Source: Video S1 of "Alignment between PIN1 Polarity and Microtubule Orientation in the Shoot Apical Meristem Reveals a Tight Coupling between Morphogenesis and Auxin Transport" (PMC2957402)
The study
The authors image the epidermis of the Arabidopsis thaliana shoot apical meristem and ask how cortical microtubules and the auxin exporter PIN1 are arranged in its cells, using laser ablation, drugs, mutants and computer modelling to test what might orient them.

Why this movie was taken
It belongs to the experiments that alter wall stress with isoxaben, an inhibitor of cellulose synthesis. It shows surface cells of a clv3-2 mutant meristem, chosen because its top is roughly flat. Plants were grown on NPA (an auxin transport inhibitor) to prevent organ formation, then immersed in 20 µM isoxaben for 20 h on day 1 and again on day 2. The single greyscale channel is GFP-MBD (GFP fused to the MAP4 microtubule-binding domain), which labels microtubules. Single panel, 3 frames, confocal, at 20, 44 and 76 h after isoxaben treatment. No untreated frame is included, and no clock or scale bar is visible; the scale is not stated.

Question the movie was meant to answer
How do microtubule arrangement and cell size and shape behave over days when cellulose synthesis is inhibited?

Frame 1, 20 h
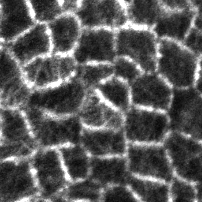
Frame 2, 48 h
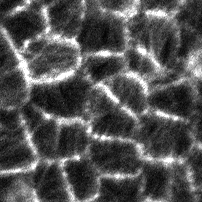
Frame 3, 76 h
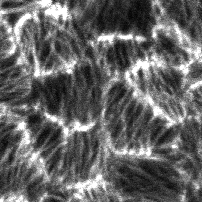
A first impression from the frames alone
Array direction jumps sharply across some shared walls and is shared across others. At 76 h the triangular cell carries steep strands leaning one way. Its partner's strands lean the other way and run close to the slanting wall, so the two arrays form a chevron. The large cell below has shallow strands, and the broad cell's steep array abuts shallow strands in its outer neighbour. The broad cell and one half of the divided cell beneath it share a steep direction. A smooth tissue-wide stress field would not readily give such jumps within one cell width. Probably each cell's array follows its own outer wall curvature, geometry or local stress once the wall is weakened, with coordination kept only across some borders. Supracellular alignment is known from other meristem work; its patchy loss here is an inference, because no untreated frame exists.

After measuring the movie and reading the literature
Three cells break their neighbours' shared microtubule direction
In one drug-treated plant shoot tip, 7 of 20 neighbouring cell pairs carry microtubule arrays 45 to 82 degrees apart, all of them involving the same 3 of 12 cells, and the source paper's legend already says directions are uncoordinated there.

What could not be tested comes first. The cause of the jumps needs untreated clv3-2 angles, outer-wall curvature and a stress model on real outlines. None can be obtained from three projections of one plant.

At the shoot tip, microtubules beneath the outer wall may share a direction across many cells. The first reader saw that, 76 h after isoxaben began to block cellulose synthesis, direction jumps across some walls and is shared across others. That is there. Of 20 neighbour pairs among 12 cells, 7 differ by 45-82° and 9 by 20° or less. The triangular cell reads 72°, its partner 117°, the large cell below 155°, the broad cell 92° and its outer neighbour 26°, with errors of roughly 4-10°. At two clean borders the change is a step. The broad/outer border is weaker, because a dim, poorly ordered strip lies between.

The recount narrows the picture. All 7 jumps involve three cells; the other 9 lie within 47-98°, and the field has a modest steep bias. Neighbours are not detectably more alike than shuffled cells (p=0.32), but the test catches only 37-60% of simulated moderate coupling. I therefore cannot say that the shared borders are chance, nor that they are coupled.

'Coordination lost when the wall weakens' is not supported. The paper reports random arrays in clv3-2 before treatment. In wild-type domes the same drug gives arrays following a circumferential pattern. Three of 6 measurable pairs already differ by 50° or more at 44 h, although those arrays are weaker. Untreated wild-type centres have scattered, frequently reorienting arrays (PMC3871827). A weak tissue cue on a flat top, made visible by bundling, is my best reading at about 55%; a common cue or moderate coupling with exceptions is the main rival.

Outline shape fits 2 of 5 elongated cells and fails in 3. Stretch fits 2 of 2 cells, with errors near 25°, and no jump cell was tested. Two cells changed direction between 44, 68 and 76 h, partly judged by eye, so some jumps may be passing.

The source paper already has the finding. The Fig. 5C legend for this meristem says 'There is no apparent coordination in the orientations', and Fig. 5D shows these cells. What remains new is angle values and counts in one small field. Frame 2 is 44 h by the legend, not 48 h. The pattern is real, reported and of low interest.

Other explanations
1. Coordination lost through isoxaben (about 8%). For: nothing in the movie. Against: pre-treatment arrays reported random; wild-type domes become more aligned. Fig. 5A is too coarse to measure, so this is not refuted in pixels.
2. Moderate neighbour coupling or common steep cue with three exceptions (about 25%). For: 9 of 12 cells within 47-98°, R=0.55. Against: no excess neighbour similarity, but low power.
3. Cell outline sets the direction (about 7%). For: 2 of 5 elongated single cells, partner and large, lie about 14° from their long axis; both are jump cells. Against: 3 of 5 are 51-82° off (triangular and two upper cells); the broad cell is nearly isodiametric. Outer-wall curvature untested.
4. Arrays follow own elongation, or the reverse (possible contributor, not scored separately). For: 2 of 2 cells tested agree within 14°. Against: landmark error about ±25° and no jump cell was tested. The paper claims this itself.
5. Some jumps are passing states (contributor). For: rounded cell about 17° at 44 h, steep by eye at 68 h, about 98° at 76 h; partner 85-95°, shallow by eye, 117°. Against: the upper-right cell's file and the paper's text describe arrays as stabilising; three time points cannot show rotation.
6. Focus, wall bleed or display artefact (about 4%). Against: masked interiors, stable to smoothing, same cells in Fig. 5D. It may affect broad/outer.
7. One smooth tissue field (about 1%). Against: steps at 2 of 2 clean jump borders profiled.

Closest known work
PMC2957402 (source, opened): same cells and experiment, lack of coordination stated. Left as new: only the angle values and pair counts.
PMC3871827 (nearest other paper, opened): untreated wild-type meristems; random, often reorienting arrays in the centre; neighbour variability quantified and tied to reorientation; says neighbouring dome cells can differ, citing Uyttewaal 2012 (not opened). Differs: no isoxaben, no clv3.
PMC3985187 (opened in part): isoxaben raises array anisotropy in cotyledon pavement cells; different tissue, no neighbour jumps in the passages read.
PMC5963923 (opened in part): cell-shape versus tissue stress; different tissue and mutant.
PMC3853881 (abstract only): pressure gives a continuous supracellular pattern in leaves.

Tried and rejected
My first draft said neighbours orient independently and that matches are chance; dropped, because 9 of 12 cells share a steep range and the shuffle test has only 37-60% power for moderate coupling.
Shuffle for extra neighbour similarity: p=0.16-0.48 depending on cells dropped, 0.24 for well-ordered cells: inconclusive.
Outline long axis as common predictor: fails in 3 of 5 elongated single cells.
Landmark stretch: uncertain, whole-field direction undefined (1.30 against 1.25, range over ±70°).
20 h baseline: only the broad cell is measurable (about 173°, against 92° at 76 h); the other two measured are undefined.
44 h: two cells measured (broad, left half) undefined.
Figure images were not on disk for measurement.

